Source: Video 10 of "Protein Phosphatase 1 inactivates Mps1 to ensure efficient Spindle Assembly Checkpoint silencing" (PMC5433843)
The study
The authors use Drosophila S2 cells and in vitro assays to ask how Mps1, a kinase of the Spindle Assembly Checkpoint, is regulated during mitosis, both at kinetochores and in the cytosol, and whether the phosphatase PP1-87B is involved.

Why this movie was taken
The cells are depleted of CENP-C by RNAi to obtain cells without kinetochores, so that only non-kinetochore Mps1 should contribute. They express wild-type EGFP-Mps1 (green, the kinase) from the Mps1 regulatory region and mCherry-α-Tubulin (red, microtubules). This is the wild-type condition, to be compared with cells expressing Mps1 mutated in a putative PP1-docking motif. Single panel, spinning disk confocal; each frame is a maximum intensity projection, one every 4 min. The printed clock runs from -8.0 to 64.0 min, with 0 at nuclear envelope breakdown. No scale bar is visible in the frames supplied.

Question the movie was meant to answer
How does mitosis proceed, and how long does it take, in a CENP-C depleted cell expressing wild-type Mps1?

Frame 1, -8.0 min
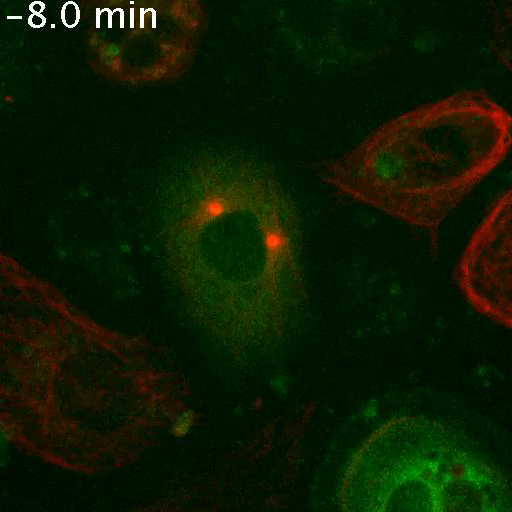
The central S2 cell is in prophase, building two microtubule asters while its nucleus is still sealed. Its two centrosomes are bright with mCherry-α-Tubulin and already sit apart on the nuclear surface, joined by few other strong microtubule arrays. The interphase neighbours instead keep long microtubule bundles around the cell edge, as is usual for S2 cells, whose centrosomes nucleate little outside mitosis. EGFP-Mps1 is diffuse in the cytoplasm and largely excluded from the nucleus, as is tubulin, so the envelope still acts as a barrier, consistent with breakdown 8 min away.

Normally, Mps1 gathers at unattached kinetochores after breakdown and starts the checkpoint signalling that generates the inhibitor of the APC/C; Mps1 in the cytosol is thought to contribute too. Attachment then silences the signal, and cyclin B and securin are destroyed. CENP-C links centromeres to the outer kinetochore, so its depletion should remove Mps1's main platform and the spindle's grip on chromosomes. Any remaining delay would then reflect soluble Mps1, which PP1-87B may normally switch off. The time from envelope breakdown to mitotic exit is therefore the readout. Chromosomes are unlabelled and this frame cannot show whether depletion worked; absence of Mps1 foci after breakdown would support it.

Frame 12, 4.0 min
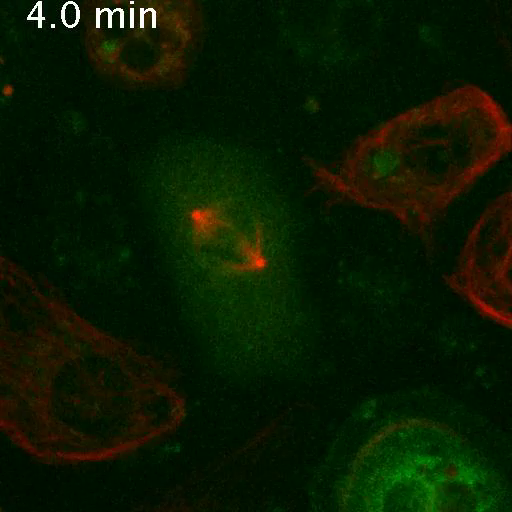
The cell has broken down its nuclear barrier and begun building a bipolar spindle. Its centrosomes move to nearly opposite sides of the nucleus by -4 min, probably pushed by motors acting on astral microtubules. At 0 min EGFP-Mps1 and tubulin enter the nuclear space, so the dark nucleus fades to a faint disc. By 4 min the poles are no farther apart, but each sends splayed microtubule bundles inward around a darker centre, probably the chromosomes. Diffuse tubulin falls by more than half outside the spindle as the bundles brighten, consistent with soluble tubulin being drawn into polymer and the spindle region; the neighbours dim only slightly, which argues against bleaching or focus alone.

EGFP-Mps1 forms no foci between the poles, although it is somewhat brighter in this thicker central region. In a kinetochore-bearing EGFP-Mps1 cell from the same study, bright foci are already present at 0-4 min. That supports effective CENP-C depletion here, though weak foci could be missed. Early spindle assembly proceeds anyway, as centrosomes and chromatin can drive it without kinetochores. Four minutes is too early to judge checkpoint delay.

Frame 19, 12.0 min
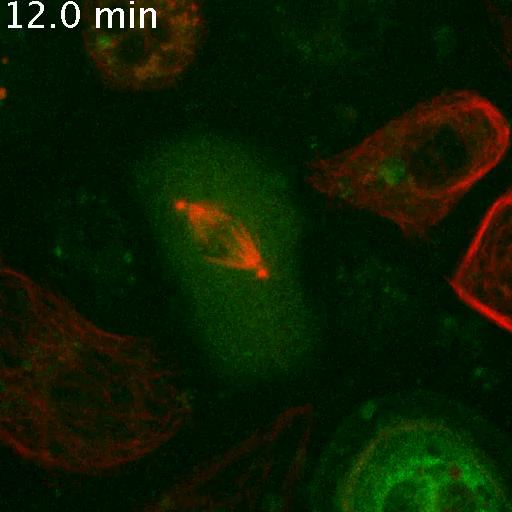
The cell turns its two facing microtubule arrays into a continuous bipolar spindle and lengthens it by roughly a third. Most of the pole separation occurs between 4 and 8 min, then slows as long bundles join the poles and bow around a darker centre. Kinesin-5 probably slides antiparallel microtubules apart, with little counter-tension expected if kinetochore fibres are missing. The slowing, and bundles that still span the middle without a compact midzone, fit prometaphase assembly better than anaphase elongation.

Small areas that exclude EGFP-Mps1 appear in the spindle from 8 min and are probably condensed chromatin. They lie off-centre, in the gap between the bundles on the flank where microtubule ends hang loose, so the chromosomes do not seem to form a central plate. Chromatin is unlabelled, so this is an inference.

By 12 min both centrosomes sit slightly beyond the bundle ends. Cortical pulling on astral microtubules may be drawing them away from the spindle body, or the linkage at the poles may be weak.

EGFP-Mps1 forms no kinetochore-like foci, which strengthens the case for effective CENP-C depletion. The cell shows no sign of mitotic exit yet, but 12 min alone does not demonstrate a checkpoint delay.

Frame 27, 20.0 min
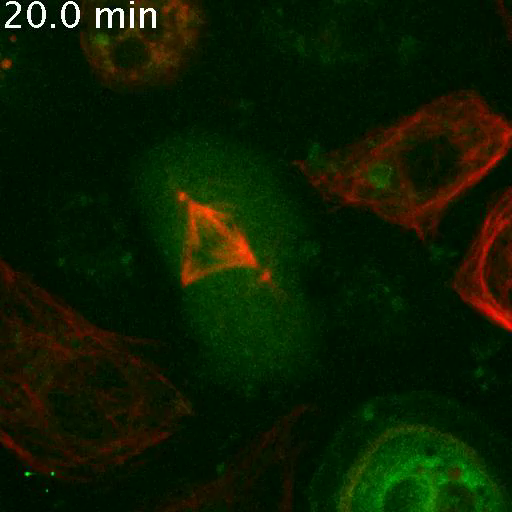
The cell is reorganising its bipolar spindle into a three-cornered one, gathering bundles into a third pole that lacks a visible centrosome. At 12 min those bundles ended loosely on one flank; by 16 min they meet at a faint corner, and by 20 min this has become a bright, tapered focus joined to both original poles. Minus-end clustering by Ncd (kinesin-14), dynein and Asp probably builds it, as these can focus microtubules without centrosomes in other fly spindles. The areas excluding EGFP-Mps1, probably chromatin, lie on this flank at 16 min and remain faintly visible inside the triangle at 20 min, so chromatin-nucleated microtubules may feed the new pole. Missing kinetochore fibres may also let bundles splay and be captured separately.

The centrosomes move only slightly farther apart, but one now sits across a clearer gap from the spindle body, with faint astral microtubules pointing away. Weak pole linkage or cortical pulling could cause this; a kinetochore-bearing EGFP-Mps1 cell from the same study shows similar gaps, so kinetochore loss need not be responsible.

EGFP-Mps1 forms no foci. The persistent bundles and lack of a compact midzone or furrow suggest the cell is still in mitosis at 20 min. S2 cells otherwise spend about 35 min before anaphase B (PMC3080273), so this is no delay.

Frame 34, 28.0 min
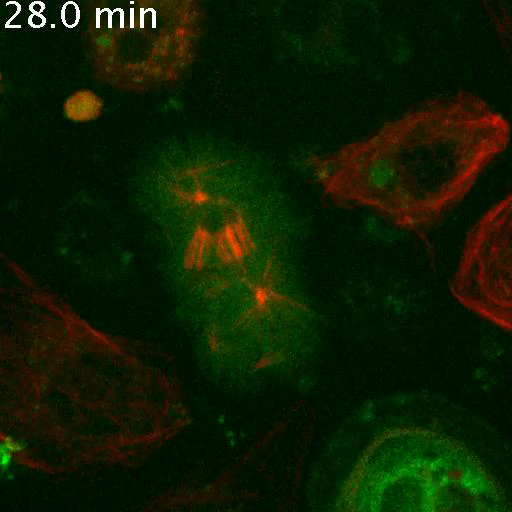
The cell is leaving mitosis, converting its three-cornered spindle into anaphase-telophase microtubule arrays. Exit has begun by 24 min: both centrosomes extend longer astral microtubules and small arrays appear in the cytoplasm away from them, consistent with Cdk1 activity falling, while the triangle persists. By 28 min its tapered ends, including the acentrosomal pole, are gone, leaving short, nearly parallel bundles in two groups between large asters. These look like central-spindle bundles, probably organised by Feo (the fly PRC1) and the Pavarotti kinesin-6 complex.

Two faint areas that exclude EGFP-Mps1 now lie at opposite ends of the bundles, probably separated chromatin. One is near a centrosome, but the other lies toward the former acentrosomal pole rather than at the second centrosome. The bundles run between these areas, at an angle to the centrosome axis. The centrosomes themselves barely separate further, so chromatin seems to part without pole-to-pole elongation, perhaps pushed by the central spindle or carried by microtubules along chromosome arms. Equal segregation cannot be judged.

EGFP-Mps1 forms no foci. Exit visible by 24 min argues against a prolonged checkpoint arrest: any signal from soluble wild-type Mps1 was insufficient to sustain one, consistent with, but not proof of, PP1-87B restraining it. No completed furrow is visible yet.

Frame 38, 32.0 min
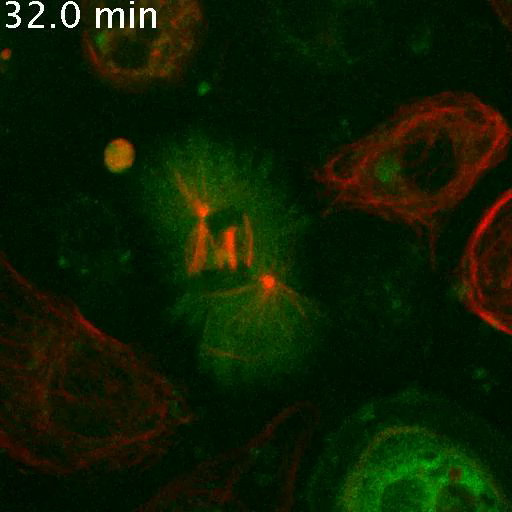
The cell is moving further into late anaphase-telophase, consolidating its central spindle while its asters fan away from it. The microtubule bundles now stand as fewer, thicker, nearly parallel bars, as expected if Feo and the Pavarotti complex keep crosslinking antiparallel overlaps. The zones that exclude both EGFP-Mps1 and tubulin become much clearer at the two ends of the bars. They are probably chromatin on either side of the central spindle, though without a DNA label neither equal segregation nor nuclear envelope reformation can be judged.

The centrosomes move closer together by roughly a sixth, the opposite of anaphase B elongation. Weakened outward sliding, or inward pulling along the bundle that now meets one centrosome, could cause this; tilting of the axis would also shorten the projected distance. The cytoplasm looks drawn in on one flank of the bars, perhaps an early furrow, but no cleavage is complete.

EGFP-Mps1 forms no kinetochore-like foci, but a broader patch between the bars is nearly twice as bright as the surrounding cytoplasm. It may be Mps1 associated with the central spindle or simply thick cytoplasm caught between chromatin masses. The continuing exit strengthens the view that soluble wild-type Mps1 did not sustain an arrest.

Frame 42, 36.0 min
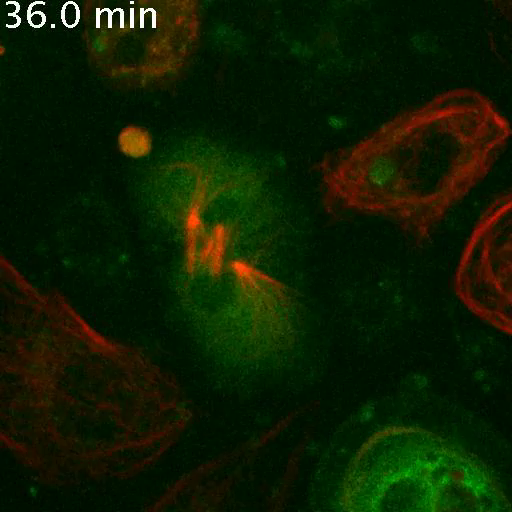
The cell is probably entering cytokinesis, gathering its central spindle into a tighter bundle as its waist narrows. The outlying microtubule bar no longer stands apart, and the remaining bars occupy about two-thirds of their former width. EGFP-Mps1 now outlines two cytoplasmic lobes joined at these bars. A RhoA-driven actomyosin ring, positioned by Pavarotti-centralspindlin and Pebble (fly Ect2), probably squeezes the bundles together, although some bars may simply have depolymerised.

The regions that exclude EGFP-Mps1 become rounder and lie farther apart beyond the bar ends, as expected of chromatin masses or re-forming nuclei in each future daughter. The centrosomes nevertheless approach each other by about another third, flanking the midzone with asters swept into the lobes. This further uncouples them from the probable chromatin and weakens axis tilt as the sole explanation.

EGFP-Mps1 remains free of foci. Cleavage is incomplete, and equal chromosome segregation cannot be judged.

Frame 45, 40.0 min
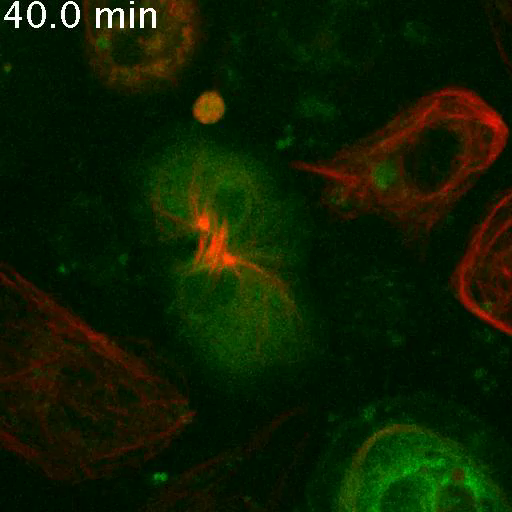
The cell is cleaving: a furrow has cut in deeply from one flank and reached the central spindle, probably driven by the actomyosin ring. EGFP-Mps1 now outlines a sharp notch there, while cytoplasm and astral microtubules still fill the opposite flank, so ingression looks lopsided and the daughters remain connected. The bars have drawn into a tighter sheaf of slanted, closely spaced microtubules, which favours squeezing over simple depolymerisation as the cause of the earlier narrowing.

Both centrosomes close in by roughly another third and now sit at the edges of this sheaf. Their asters sweep back into the daughters and curve around rounder areas that exclude Mps1 and tubulin. These are probably re-forming nuclei, since Mps1 was also kept out of the prophase nucleus, though compact chromatin could exclude it too. They barely move apart, so the centrosomes are shifting independently of them.

EGFP-Mps1 still forms no foci, and progress into cytokinesis by 40 min confirms that the earlier exit was not a transient spindle rearrangement.

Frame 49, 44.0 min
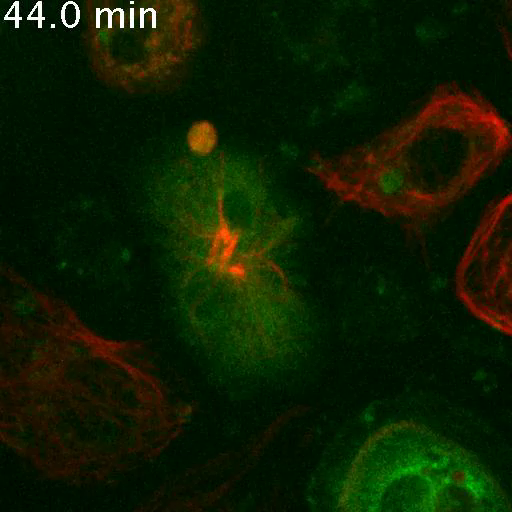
The cell appears to be losing ground in cytokinesis: its furrow is relaxing rather than closing. The sharp notch that reached the central spindle at 40 min refills with EGFP-Mps1-containing cytoplasm, and the waist widens by about half, back to roughly its width at 28 min. On the opposite flank cytoplasm and microtubules extend outward in a small protrusion. The actomyosin ring may be weakening or poorly anchored on one side. Cortical blebbing could also contribute, since normal S2 telophases bulge at the equator and poles (PMC6003134), as could spreading of the flattening cell, so regression is likely but not yet established.

The central spindle is nevertheless still compacting, from several slanted strands to about two short, thick bars, probably by bundling and loss of outlying microtubules. The centrosomes edge slightly closer, and one now sits across a small gap from the bars. The other sends a long bundle past the probable nucleus in its lobe, consistent with interphase-like microtubule growth.

EGFP-Mps1 still forms no foci, so mitotic exit holds, but separation of the daughters is not assured.

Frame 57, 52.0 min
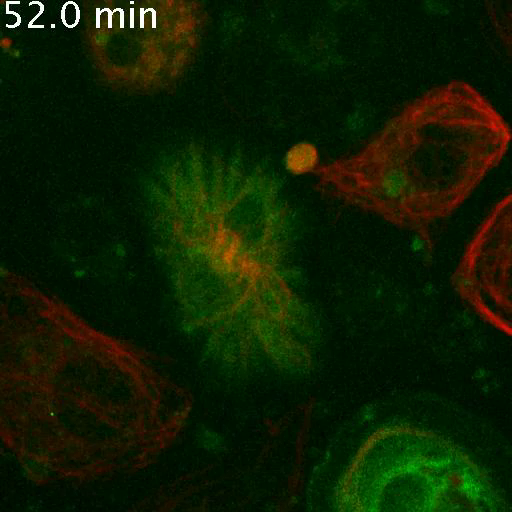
The cell is returning to an interphase organisation, dismantling its mitotic microtubules while it spreads. Its central spindle shortens into a compact block by 48 min and is markedly dimmer by 52 min. The bright centrosome beside it also fades into a mesh of microtubules, most abruptly after 48 min. Falling Cdk1 and Polo activity probably sheds γ-tubulin from the centrosomes, as interphase S2 centrosomes nucleate little, although a focal shift toward the substrate may add to the dimming.

Microtubules now fan toward the cell edge, where EGFP-Mps1-containing cytoplasm forms radial ridges, probably actin-supported folds of a spreading lamella. The smaller of the two Mps1-excluding areas grows to about the size of the other, which favours re-formed, expanding nuclei over compact chromatin. Between 48 and 52 min the two also begin to approach each other, by roughly a sixth, as the midzone between them weakens.

The sharp furrow has not returned, and cytoplasm looks continuous beside the fading bars. This strengthens the case for furrow regression and a binucleate cell, though flattened, abutting daughters could look alike. EGFP-Mps1 forms no foci but is brightest between the nuclei, where cytoplasm may be thickest or some Mps1 may associate with the midzone.

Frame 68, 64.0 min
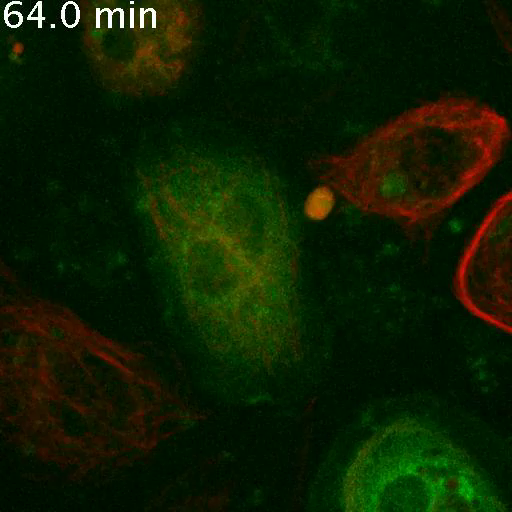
The cell has completed its return to interphase, apparently as a single binucleate cell. It takes apart the last of its central spindle: the compact block shrinks to a remnant by 56 min, leaves only a thin microtubule strand between the nuclei by 60 min, and is replaced by 64 min with a fine mesh plus a few long bundles along one edge, beginning to resemble its interphase neighbours. The radial ridges smooth out as the cell settles into one rounded-oblong outline.

The two Mps1-excluding nuclei continue to draw together, by up to about a fifth, probably because the midzone no longer holds them apart and microtubule motors recentre them. With no cleft between them, furrow regression is now the best reading, though a membrane marker would be needed to prove it. A kinetochore-bearing EGFP-Mps1 cell from the same study also ends with two nuclei in one cytoplasm, so loss of CENP-C need not be the cause. Chromosome segregation remains unknown.

EGFP-Mps1 stays cytoplasmic without kinetochore-like foci, brightest around and between the nuclei. The answer from this cell is bipolar-then-three-cornered spindle assembly, exit visible by 24 min after envelope breakdown with the spindle gone by 28 min, and probable failure of cytokinesis. Whether soluble Mps1 needs PP1-87B docking to permit that exit requires the mutant.

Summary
Mps1 normally gathers at unattached kinetochores and starts the checkpoint signal that holds the APC/C back. In this cell, depleted of CENP-C to remove kinetochores, EGFP-Mps1 formed no kinetochore-like foci, though it was somewhat brighter around the spindle and later between the nuclei. The cell was in prophase at -8 min, with two active centrosomes on an intact nucleus. It lost its nuclear barrier at 0 min, built a bipolar spindle by 12 min with probable chromatin off-centre, and gathered loose bundles into a third pole without a centrosome by 20 min. At 24 min the triangular spindle persisted, but asters were lengthening and cytoplasmic microtubules reappearing, probably as Cdk1 activity fell. By 28 min central-spindle-like bars had replaced it, with probable chromatin at both ends. The bars compacted as a furrow cut in, deeply from one flank by 40 min. The waist widened again by 44 min, then the centrosomes dimmed and microtubules spread. By 64 min the cell had an interphase-like network and two Mps1-excluding nuclei, apparently in one cytoplasm.

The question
The movie answers this for one cell. Mitotic exit was visible by 24 min after envelope breakdown, and the spindle was gone by 28 min; later frames confirm that exit continued. This is sooner than the roughly 35 min that S2 cells spend before anaphase B (PMC3080273). Mitosis went through a misshapen spindle without prolonged arrest and ended in apparently failed cytokinesis, so soluble wild-type Mps1 did not sustain a checkpoint block. In the study's matching movie of a CENP-C depleted cell with the docking-site mutant, the multipolar spindle lasts to about 124 min, roughly five times longer. That supports PP1-87B docking as what lets soluble Mps1 be switched off, though two single cells cannot give typical durations. Chromosomes are unlabelled, so exact anaphase onset and segregation remain unknown, and missing foci support kinetochore loss without proving it.

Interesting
The spindle formed a centrosome-free third pole on the flank holding the probable chromatin, and one probable chromatin mass later lay toward that pole rather than at the second centrosome. The docking-mutant cell also gained a third pole, so this may be common without kinetochores; centrosomes standing off the spindle body are not specific, since a kinetochore-bearing cell shows them too. The observation is firm but the cause is uncertain; co-depleting Ncd or Asp, with a histone marker, would test it.

The centrosomes moved toward each other from 28 to 44 min while the probable nuclei moved apart from 32 to 40 min and then stayed apart. This suggests that centrosomes uncouple from chromatin during exit. I am moderately confident, because axis tilt could explain part of the shortening. Three-dimensional tracking with centrosome and histone markers, with and without kinetochores or dynein, would separate these.

The furrow regressed despite compact central-spindle bars, apparently leaving a binucleate cell. A wild-type Mps1 cell with kinetochores also ended binucleate in the same study, which weakens CENP-C loss as the explanation; a poorly anchored ring, cell flattening or light damage could be responsible. Regression is likely but unproven without a membrane marker. Imaging membrane, myosin and histone in depleted and control cells, at lower light doses, would show the cause.

